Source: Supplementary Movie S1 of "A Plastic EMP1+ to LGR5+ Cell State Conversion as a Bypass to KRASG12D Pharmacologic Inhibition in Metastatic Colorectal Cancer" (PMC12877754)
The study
The authors treat mouse and human colorectal cancer models with RMC-9945, a covalent inhibitor of active RAS-G12D, and study how tumour cells respond.

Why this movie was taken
To follow cell states live in mouse tumour organoids (AKTP: loss of Apc, Trp53 and Tgfbr2, plus Kras G12D) grown for 3 days before imaging. Two knock-in reporters are shown: Lgr5-EGFP (green), marking a stem cell-like state, and Emp1-tdTomato (red), marking a state called high-relapse cells. Top row: one organoid given vehicle. Bottom row: one organoid given 100 nM RMC-9945. The three columns are XY planes of the same organoid at different depths from its centre (labelled -10.5, 0 and 10.5 µm). Imaged by dual-view oblique plane (light-sheet) microscopy; the 0 h frame is before treatment, then every hour to 48 h, with medium refreshed at 12 h. Scale bar 50 µm.

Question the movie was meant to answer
Over 48 h, with or without the inhibitor, does the mix of the two reporters in an organoid change, and if so, do individual cells change colour or are cells lost?

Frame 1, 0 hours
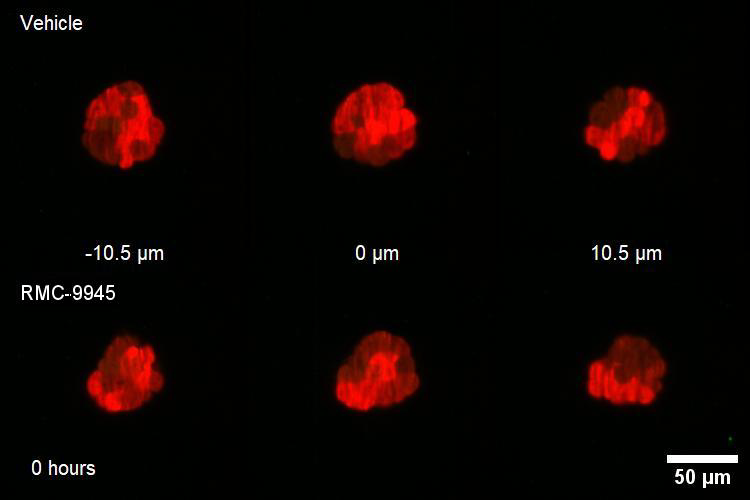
These organoids are small clusters of mouse colorectal cancer cells whose identity remains plastic. Apc loss keeps Wnt/β-catenin signalling on, which in other intestinal tumours supports the Lgr5 stem-like programme. Kras G12D holds RAS in its active, GTP-bound form and drives MAPK signalling, while loss of Trp53 and Tgfbr2 removes brakes on growth and survival. Lgr5-EGFP reports the stem-like state and Emp1-tdTomato the high-relapse state, which earlier work linked to cells that disseminate and seed recurrence. RMC-9945 will block active RAS-G12D, testing whether cells depend on that signal to hold their state, to survive, or both. A reporter shift within persisting cells would mean switching; disappearance of one class would mean selection.

Before treatment, both organoids are dominated by the Emp1 state. Each is a compact cluster roughly 55 µm across, with rounded cells bulging at its edge and no obvious lumen. Emp1-tdTomato is present throughout but uneven: strongly expressing cells sit directly beside much dimmer ones at all three depths, so cells sharing one genotype and medium already differ in state. No cell is clearly Lgr5-EGFP-high, although the dimmest cells could carry a little. The two organoids start out similar. Because both fluorescent proteins are usually long-lived, tdTomato may outlast a fall in Emp1 transcription.

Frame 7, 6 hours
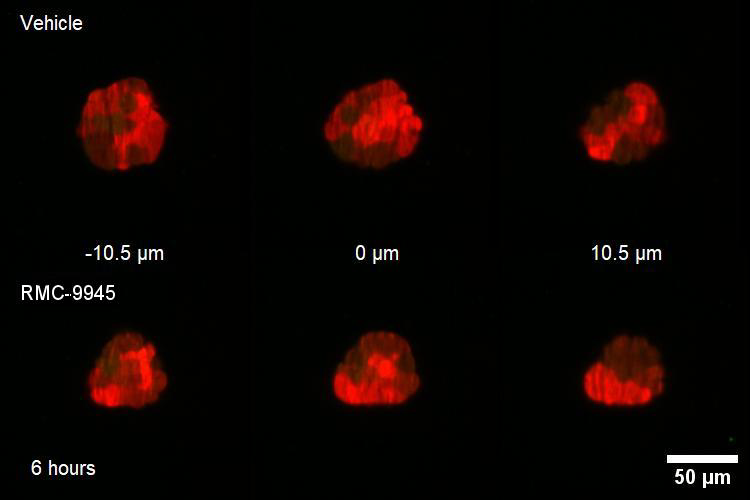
The two organoids begin to diverge in growth before they diverge in state. The vehicle organoid widens from about 59 to 69 µm in its middle plane, probably as cells grow and perhaps divide, although rearrangement could contribute. The treated organoid gains almost no area and its lower edge flattens. That would fit early loss of the growth drive from RAS-G12D through MAPK, but one organoid per condition and a small difference make this tentative.

Cell identities largely hold. Strong Emp1-tdTomato patches remain beside the same dim neighbours in both organoids, with no obvious loss of cells. MAPK output can fall within hours of RAS inhibition in other models, but a state change must also pass through transcription, and existing tdTomato must be diluted or degraded. Dim cells show a slightly clearer trace of Lgr5-EGFP in both organoids, as their tdTomato weakens, so this cannot yet be credited to the inhibitor.

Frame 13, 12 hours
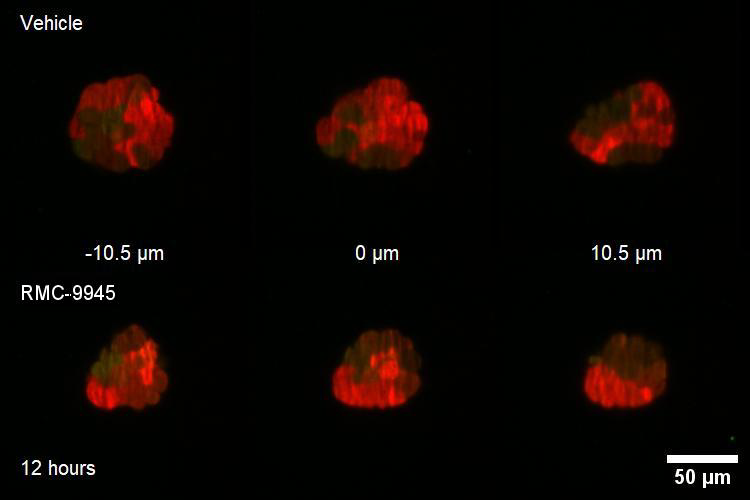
The growth gap widens while both organoids drift the same way in state. Vehicle cells keep adding tissue, and their organoid spreads from about 69 to 78 µm across its middle plane and bulges into lobes. The RMC-9945 organoid stays near 60 µm. This strengthens the idea that the inhibitor is restraining growth, although it remains one organoid per condition.

Lgr5-EGFP rises gradually in the already dim cells, which stay in place beside strongly Emp1-tdTomato neighbours. Even those bright neighbours lose some tdTomato in both organoids, so neither the fade nor the EGFP rise can yet be credited to RAS-G12D inhibition. Growth could dilute tdTomato in vehicle; the barely enlarging treated organoid must rely more on protein turnover, and bleaching could contribute to both.

In the treated centre, an Emp1-high cell rounds into a ball about 12 µm across by 9 hours, beside a dark pocket that opens at 8 hours and small bright pieces. It could be dividing, or beginning to die next to a tiny lumen; no separation into daughters is seen. There is no shedding or collapse elsewhere.

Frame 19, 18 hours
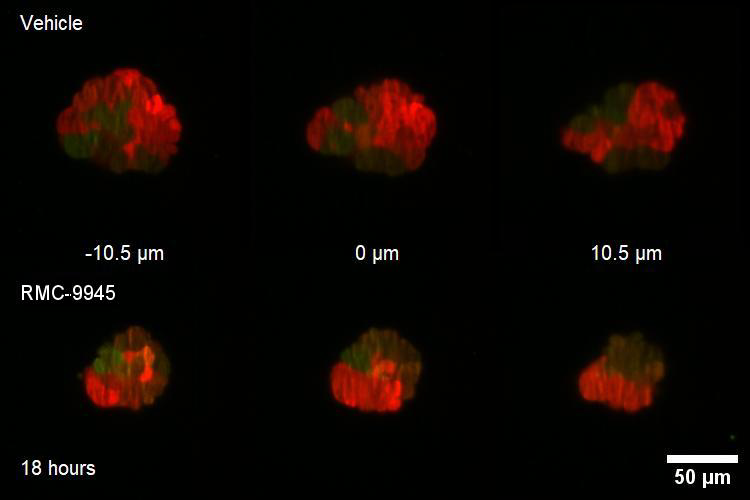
The inhibitor-treated cells now begin to differ in state as well as growth. Under RMC-9945, Lgr5-EGFP builds up gradually not only in the dimmest cells but also in neighbours still carrying substantial Emp1-tdTomato. Flank cells that stay in place now carry both reporters, which looks like conversion caught midway, with new EGFP made before old tdTomato is cleared, although light from adjacent cells could add to the overlap. The bright central cells also become double-positive, but their earlier rounding makes them weaker evidence. Falling MAPK output probably lets the Wnt-driven Lgr5 programme rise. Slower growth would also concentrate stable EGFP: summed over the three planes, EGFP rises similarly in both organoids, while the treated one has less tissue to share it. The large Emp1-high patch opposite barely changes, so the response is uneven.

Vehicle cells keep growing, widening their organoid from about 78 to 91 µm, while the treated one remains near 63 µm. Their Lgr5-EGFP strengthens mainly within dim patches that keep sharp borders with Emp1-high cells, perhaps because related cells inherit a state. One cell-sized Emp1-positive lobe bulges from the treated margin at 17 hours and is gone by 18 hours, leaving a faint speck outside. It may have retracted, shifted plane or been shed; cell loss is otherwise not evident.

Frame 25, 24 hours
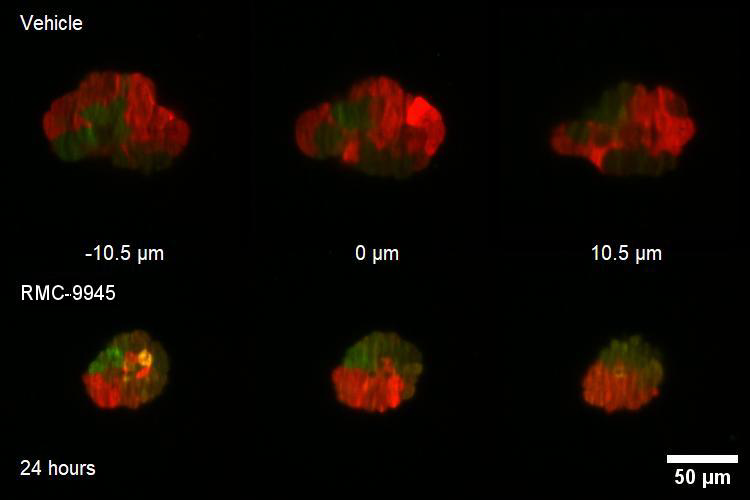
Under RMC-9945, surviving cells continue moving from the Emp1 state toward the Lgr5 state, and the change now reaches the large Emp1-high patch. On the opposite side, cells that stay in place lose tdTomato over these hours as EGFP strengthens. In the deepest positive plane, the Emp1-high patch gains EGFP while its tdTomato holds almost steady, so the Lgr5 programme appears before the Emp1 reporter leaves. Because this organoid stays near 64 µm, growth can dilute little tdTomato; where it falls, reduced synthesis plus protein turnover is the likelier cause, with bleaching a possible addition.

The bright central cells turn strongly double-positive, mostly in the last two hours, but they also become small and begin to fragment. Converting cells need not break up, so they are probably dying, with condensed or autofluorescent contents, and the flank cells are better evidence of conversion.

Vehicle cells keep growing, from about 91 to 106 µm, and retain large Emp1-high regions beside Lgr5 patches. One flank cell group brightens in tdTomato at mid-depth while a neighbouring plane loses bright signal there, so it may have shifted in depth.

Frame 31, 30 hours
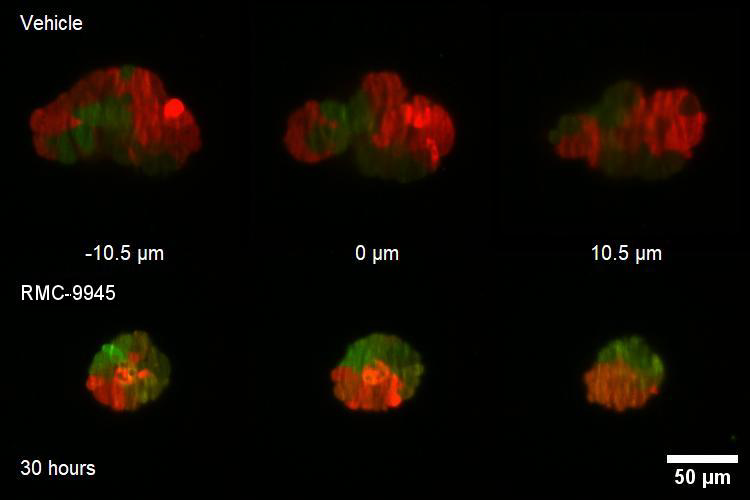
Under RMC-9945, the persisting cells advance toward the Lgr5 state while the organoid stays near 65 µm. Flank cells that were mixed at 24 hours become more clearly Lgr5-EGFP-positive, especially in the middle and deepest positive planes, while the opposite Emp1 patch keeps its place and nearly all its tdTomato but gains EGFP. This gradual shift without shrinkage again favours conversion, at different speeds in neighbouring cells.

The double-bright central material behaves differently. The fragments off-centre in the most negative plane break up and vanish by 28 hours. Over the same hours a cluster of small ring-like bodies gathers nearer the organoid's centre, in that plane and in the middle one. That fits dying-cell debris being moved, engulfed or collected in a central space better than conversion, so some loss probably accompanies switching.

Vehicle cells widen their organoid from about 106 to 122 µm, and a constriction deepens beside one lobe holding both states. The bright Emp1-high cell group reappears one plane away, supporting a depth shift, and one cell there ends rounded; whether for division or extrusion is unclear.

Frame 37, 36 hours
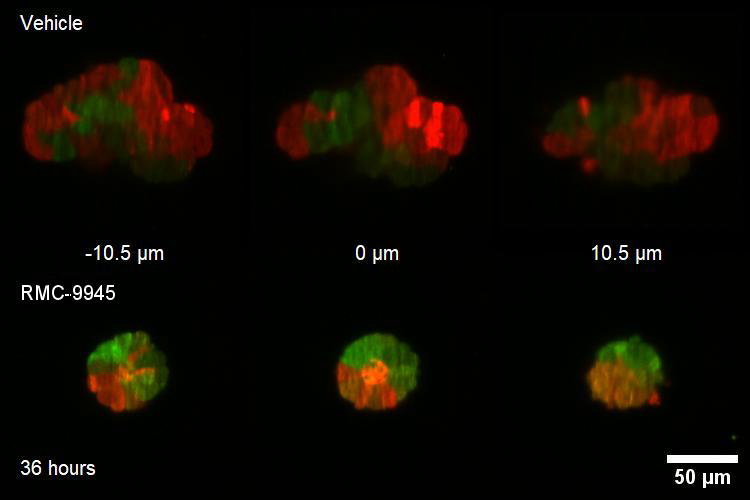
Under RMC-9945, persisting cells carry the Lgr5 programme further while the organoid compacts slightly, from about 65 to 58 µm across the middle plane. Lgr5-EGFP strengthens along the already converted side, and in the deepest positive plane the Emp1 patch keeps its place but gains EGFP by about a third while tdTomato weakens only slightly. Loss of Emp1 cells alone would not make their region double-positive, so conversion remains the main explanation. Some loss probably accompanies it: an Emp1-high body at the margin dims in the middle plane and ends protruding one plane away, perhaps an extruding cell, and the central ring-like debris persists.

Vehicle cells keep expanding their organoid, from about 122 to 135 µm, and both states remain. The rounded Emp1-high cell flattens at 31 hours and is gone from its plane by 32 hours, but two smaller bright bodies appear there at 33 hours, while bright mid-depth cells enlarge and separate into two columns. This favours division and reintegration over extrusion, though depth shifts remain possible and no dividing furrow is resolved. Small Emp1-high bodies appear beside Lgr5 cells within hours, probably by moving into view.

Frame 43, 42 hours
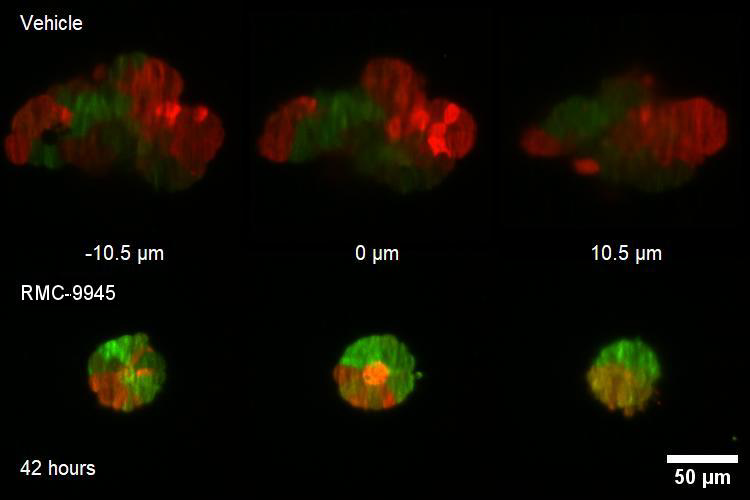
Under RMC-9945, conversion continues in cells that stay put. In the deepest positive plane, the former Emp1 patch gains EGFP by about 30% while tdTomato falls only about 10%, so it moves toward balance mainly by making or retaining EGFP. In the middle plane, its Emp1 neighbours lag but gain EGFP too. Compaction has nearly stopped, at about 56 µm, so the residual tdTomato is probably being cleared by turnover rather than dilution.

A smaller route of loss continues alongside. The protruding Emp1-high body disappears between 39 and 40 hours, leaving only specks, which supports extrusion or death. Small double-positive buds bulge from the same plane's margin at 41 hours, and a first ring-like Lgr5-EGFP vesicle sits outside the middle plane's margin at 42 hours. The central ring-like fragments merge into one compact mass within about three hours. Wedge-shaped cells converge on it, so it is probably dead-cell debris packed into a small lumen.

Vehicle cells widen their organoid from about 135 to 152 µm and keep both states. Their Emp1-high columns resolve into several rounder cells, probably through division and rearrangement. A dark gap opens abruptly in one lobe by 42 hours, either a lumen or a fold entering the plane.

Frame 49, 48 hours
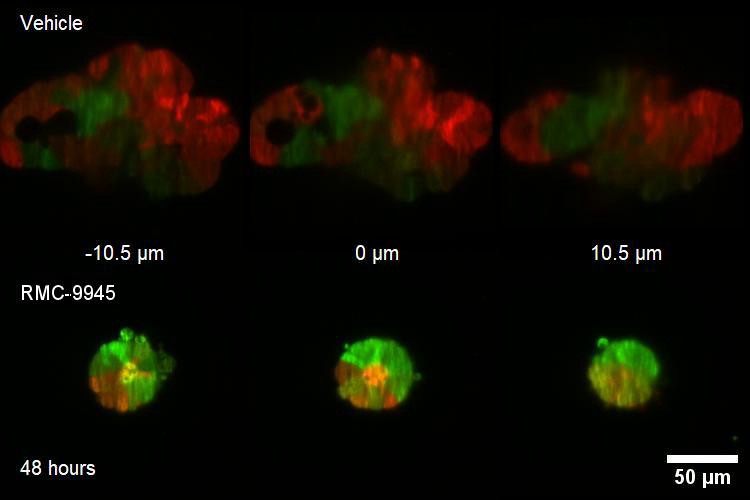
By 48 hours, RMC-9945 has left a small organoid, near 56 µm, whose intact cells have shifted toward the Lgr5 state. In the deepest positive plane, former Emp1-high cells keep their place as EGFP draws level with tdTomato; lagging Emp1 neighbours elsewhere also carry EGFP. Change within surviving cells thus explains most of the shift. Growth arrest contributes, because stable EGFP is no longer shared among new cells: summed over the three planes, EGFP has risen about ninefold since 0 hours in both organoids. Its rise per area, about ninefold against twofold in vehicle, cannot therefore be read directly as promoter induction.

Loss is a smaller route and not confined to Emp1 cells. A shed-looking cluster lies outside the margin from 43 hours, larger Lgr5-EGFP-positive vesicles protrude from 45 hours, and the central debris appears brightly in the most negative plane at 48 hours, probably by shifting depth.

Vehicle cells retain both states as their organoid reaches at least 170 µm, crowding its imaging field. The gap in one lobe enlarges into rounded cavities that come and go in the middle plane but persist one plane away. This favours shifting, fluid-filled lumens over the fold I considered, though the septated hole among Emp1 cells could be vacuolation. With one organoid each, RAS-G12D dependence of the Emp1 state remains an inference.

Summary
These tumour cells share driver mutations but occupy different, changeable states. At 0 h both organoids are mostly Emp1-tdTomato-positive, with bright and dim cells side by side. Vehicle cells keep growing, widening their organoid from about 55 to at least 170 µm by 48 h. Lgr5-EGFP emerges in their dim patches by 12 h and strengthens, while large Emp1-high regions persist and a lobe develops cavities from 42 h.

Under RMC-9945, growth nearly stops by 12 h, as another KRAS G12D inhibitor does in colorectal cancer cells (PMC10181928). From 18 h, EGFP accumulates in cells still carrying tdTomato. The dim side becomes clearly Lgr5-positive, and by 36 h the Emp1 patch in the deepest positive plane is double-positive, with the reporters about level by 48 h. The organoid peaks near 65 µm, then compacts to about 56 µm. A central Emp1-high cell rounds up by 9 h; central material fragments from 24 h and the margin sheds later. Probably, reduced MAPK output withdraws support for Emp1 and permits Wnt-driven Lgr5 expression; MEK inhibition raises LGR5 in colorectal cancer organoids (PMC6522484). The movie does not measure these steps.

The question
Partly answered. The mix shifts strongly toward Lgr5-EGFP under RMC-9945, and more modestly in vehicle, where both states coexist at 48 h. Change within persisting cells is the better explanation: in the treated +10.5 µm plane, the Emp1 patch broadly keeps its place from 12 to 48 h, gaining EGFP about eightfold while losing only about a third of its tdTomato. Simple loss of Emp1 cells would not produce that intermediate. Some loss accompanies it: central fragments (24–36 h), an Emp1-high body gone by 40 h, and marginal Lgr5-positive vesicles (42–48 h).

The size of the switch is less certain. tdTomato per area falls in both organoids, to about 36% in vehicle and 53% under drug, so fading alone is not drug-specific. Summed over the three planes, tdTomato rises about 1.6-fold in vehicle, which must keep making it, but halves under drug. Summed EGFP rises about ninefold in both, so growth arrest concentrates it in the treated organoid. A rough balance over the last 24 h, assuming stable EGFP and equal growth in all directions, still puts net EGFP gain per volume about threefold higher under drug. Bleaching and dimming with depth are uncorrected, individual cells are not tracked, three planes can miss movement, and each condition has one organoid.

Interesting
First, vehicle cells gain Lgr5-EGFP in coherent patches that border Emp1-high regions (12–48 h). Related cells may inherit a state, or neighbours may reinforce it. I am confident of the patches, not the cause; multicolour lineage barcoding with three-dimensional tracking would separate them.

Second, treated cells become wedge-shaped around a compact, double-bright central mass (36–48 h). Survivors may polarise around a small lumen packed with dead-cell debris, or engulf it. The arrangement is fairly clear, its contents uncertain. Staining for ZO-1, apical aPKC and cleaved caspase-3, plus an unlabelled-organoid control for autofluorescence, would test this.

Third, Lgr5-positive vesicles appear at the treated margin from 42 h and become prominent from 45 h, suggesting that entering the Lgr5 state does not guarantee survival, although harmless blebbing is possible. My confidence in death is low. Live annexin V and caspase reporters, with drug washout to test regrowth, would show whether converted cells die or persist as a reservoir.

